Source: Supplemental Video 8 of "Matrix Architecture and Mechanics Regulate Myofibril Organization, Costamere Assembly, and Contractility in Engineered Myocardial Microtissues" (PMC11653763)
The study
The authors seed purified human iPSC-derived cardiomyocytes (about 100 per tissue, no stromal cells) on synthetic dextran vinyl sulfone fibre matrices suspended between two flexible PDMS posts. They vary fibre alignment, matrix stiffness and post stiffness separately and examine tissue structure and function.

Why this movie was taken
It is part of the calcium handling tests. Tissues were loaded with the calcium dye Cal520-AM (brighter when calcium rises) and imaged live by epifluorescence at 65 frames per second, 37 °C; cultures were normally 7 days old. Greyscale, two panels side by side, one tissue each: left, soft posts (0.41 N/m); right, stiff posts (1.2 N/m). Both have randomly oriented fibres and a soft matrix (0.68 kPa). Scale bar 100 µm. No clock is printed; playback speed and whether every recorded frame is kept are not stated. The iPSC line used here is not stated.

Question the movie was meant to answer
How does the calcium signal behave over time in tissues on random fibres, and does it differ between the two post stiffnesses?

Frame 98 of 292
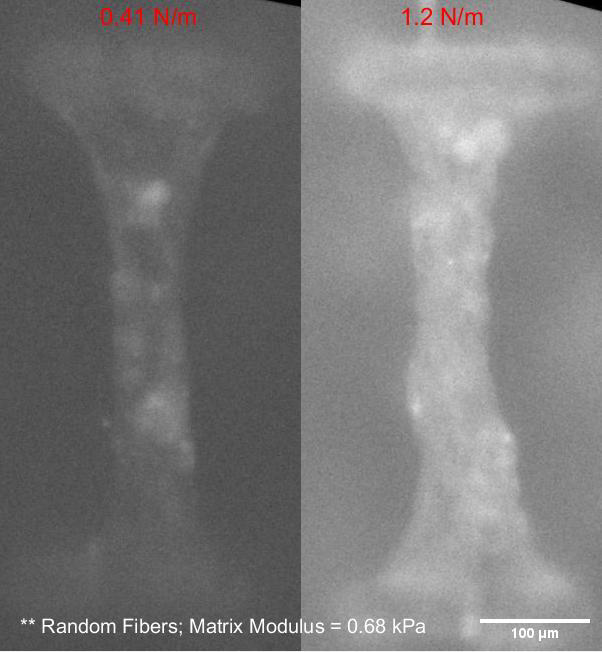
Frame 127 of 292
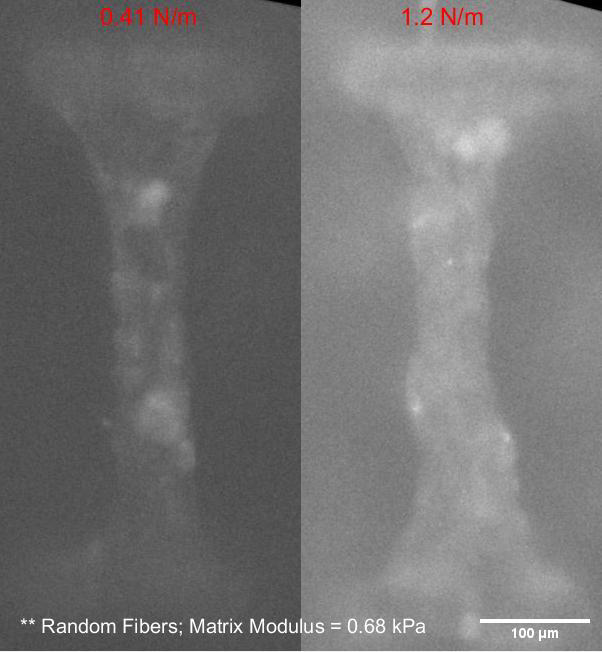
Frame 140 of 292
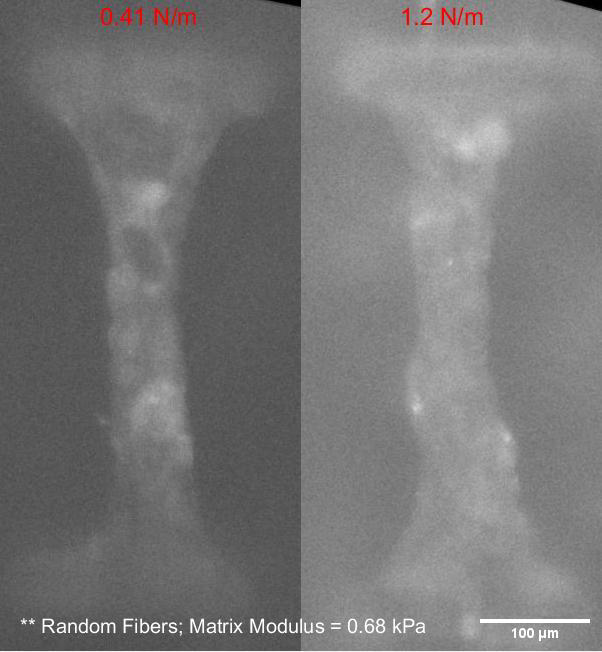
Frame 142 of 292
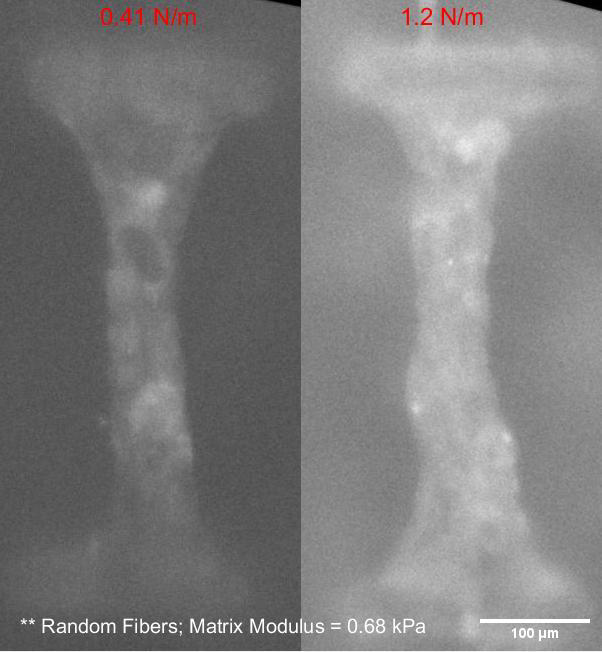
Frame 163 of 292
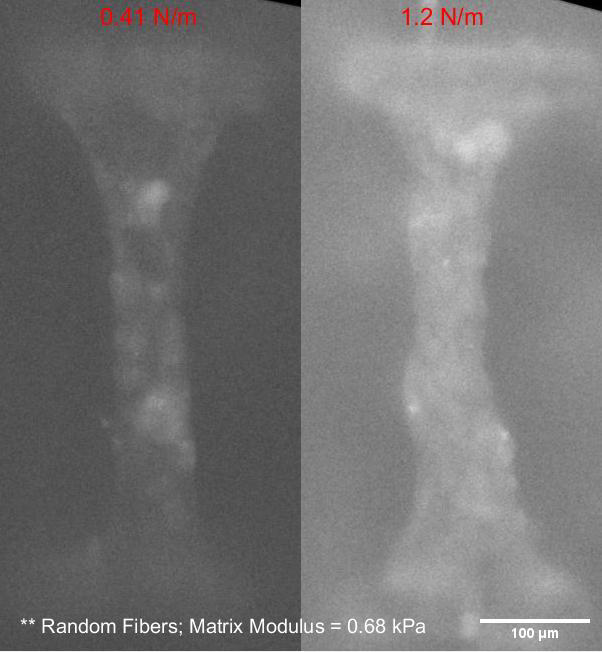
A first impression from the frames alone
One early, nearly full-sized calcium transient followed by a normal-length rather than compensatory pause. The stiff-post onsets are separated by about 66, 44, 67 and 67 frames. The third beat therefore comes about a third early, and the old rhythm then restarts from it. Its Cal520 rise is only about 5% smaller and its half-height duration only about 15 ms shorter than in the beat before, so the calcium stores and release channels had recovered almost fully. Cal520 is still falling slightly at frame 140 and then rises along the whole strip at once, with no slow foot or local pre-rise seen beforehand. The pause fits an ectopic beat that reset the pacemaker, or a pacemaker that fired early once. A missing foot weakly disfavours triggering by widespread spontaneous sarcoplasmic reticulum release, but a few triggering cells could be hidden. Timing assumes that no frames were dropped. One event in one tissue cannot be linked to post stiffness.

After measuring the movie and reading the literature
One early heartbeat that restarts the tissue's rhythm
In one tiny lab-grown heart tissue, one of five beats came a third too early with a nearly normal calcium rise, and the next beat followed after one ordinary interval, as if the tissue's clock had been restarted.

What could not be tested comes first. There are no timestamps, no voltage signal and no timed stimuli, and there is one early beat in one tissue. So the cause, the reset mechanism and any link to post stiffness are open.

The stiff-post tissue beats about once a second, apart from one beat. Its calcium onsets are separated by 66.5, 43.8, 67.3 and 66.7 frames. The third of five beats is a third early, and the next follows after one ordinary interval. The soft-post tissue beside it is regular, and so are all tissues in five other movies, including the single other tissue of this condition.

The early beat is nearly normal. Its peak lies on the bleaching trend within 1.5% of the rise in 20 of 20 regions. Its upstroke coincides with a regular beat sampled at the same phase. Tissue motion is about 88-101% of the beat before. Its transient is shorter in 20 of 20 regions, by about 9 ms once the raised baseline is allowed for. Near-full calcium recovery is plausible, but a flat-topped, uncalibrated dye could hide a loss, and the paper's own plotted early beat, at a shorter interval, is smaller.

Could frames be missing? I cut 22-23 frames before regular beats. The baseline looks the same as before the real early beat, so baseline is no defence. Duration is: the cut beats last 18.2-18.4 frames, the real one 17.7. A truly early beat is the better reading.

No foot precedes it. The test finds an injected patch of 10-20% of the transient, so obvious local release in the focused strip lasting a frame or more is excluded; briefer or out-of-focus triggers are not.

Did it begin elsewhere? Against a common origin, its regional profile matches the others less well and its lower end leads by 1-2 ms more. But this is absent in the next frame and extends over off-tissue glow. I do not claim it.

The best reading is one premature beat after which the oscillator restarted. The normal pause cannot separate an ectopic focus from one early discharge of the usual one. Human iPSC cardiomyocyte spheroids can be triggered early at such phases, and cardiomyocyte cultures often change pacemaker site.

The paper already reports irregular rhythm in this condition and plots an early transient. What is left is a measured description of one ordinary event.

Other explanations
1. Lost or cut frames (about 0.04). Decisive test, raw timestamps, cannot be run. For: when I cut 22-23 frames before regular beats the pre-onset level is 153.6-154.4, indistinguishable from the real 154.1, so baseline level alone cannot exclude a cut. Against: those cuts leave the duration at 18.2-18.4 frames, whereas beat 3 lasts 17.7; regular beats within any panel of the calcium movies differ by at most about 0.4 frame. Beat 2's decay also runs unbroken to frame 140.
2. Triggered by spontaneous store calcium release (about 0.2, within the main reading). For: the authors call the condition pro-arrhythmic. Against: no local pre-rise above about 10-20% of the transient. Out-of-focus triggers or ones shorter than a 15 ms frame remain possible.
3. Shifted starting site (about 0.3, within the main reading). For: lower profile correlation and a 1-2 ms relative lead of the lower end. Against: one frame only, and regular tissues vary by up to about 1.3 ms.
4. Continuously varying intervals (about 0.05). Against: the other 3 of 4 intervals agree within 1.2%; four intervals cannot settle it.
5. Effect of post stiffness: not testable here.

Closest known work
PMC11653763 (source, opened): nearest. Same condition, irregularity quantified, an early transient plotted. Left over: measured reset timing, near-full size, missing foot, in one event.
PMC12900431 (opened): phase response curves of human iPSC cardiomyocyte spheroids; stimuli after phase 0.38-0.71 shorten the cycle. The early beat here falls at phase 0.66. Differs: imposed stimuli, voltage dye, no fibres.
PMC9541716 (opened): murine cultures often switch pacemaker site. Differs in species and geometry.
PMC6773847 (opened): beat-rate variability in human stem-cell cardiomyocytes; no single early-beat analysis in passages read.
PMC3433449 (abstract only): CPVT iPSC cardiomyocytes with afterdepolarisations; relates to the triggered-beat rival.

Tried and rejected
Repeated frames: none. Display saturation in the strip: no pixel above 250. Pre-onset baseline as proof against a cut: rejected by my own simulated cuts; duration used instead. Slow foot or local pre-rise: none, with injected positive control. Shifted origin: looked clear at first, then failed in the next frame and in off-tissue glow. Weaker contraction of the early beat: at most slight. Same event in other movies: none. First motion script failed on a software option.

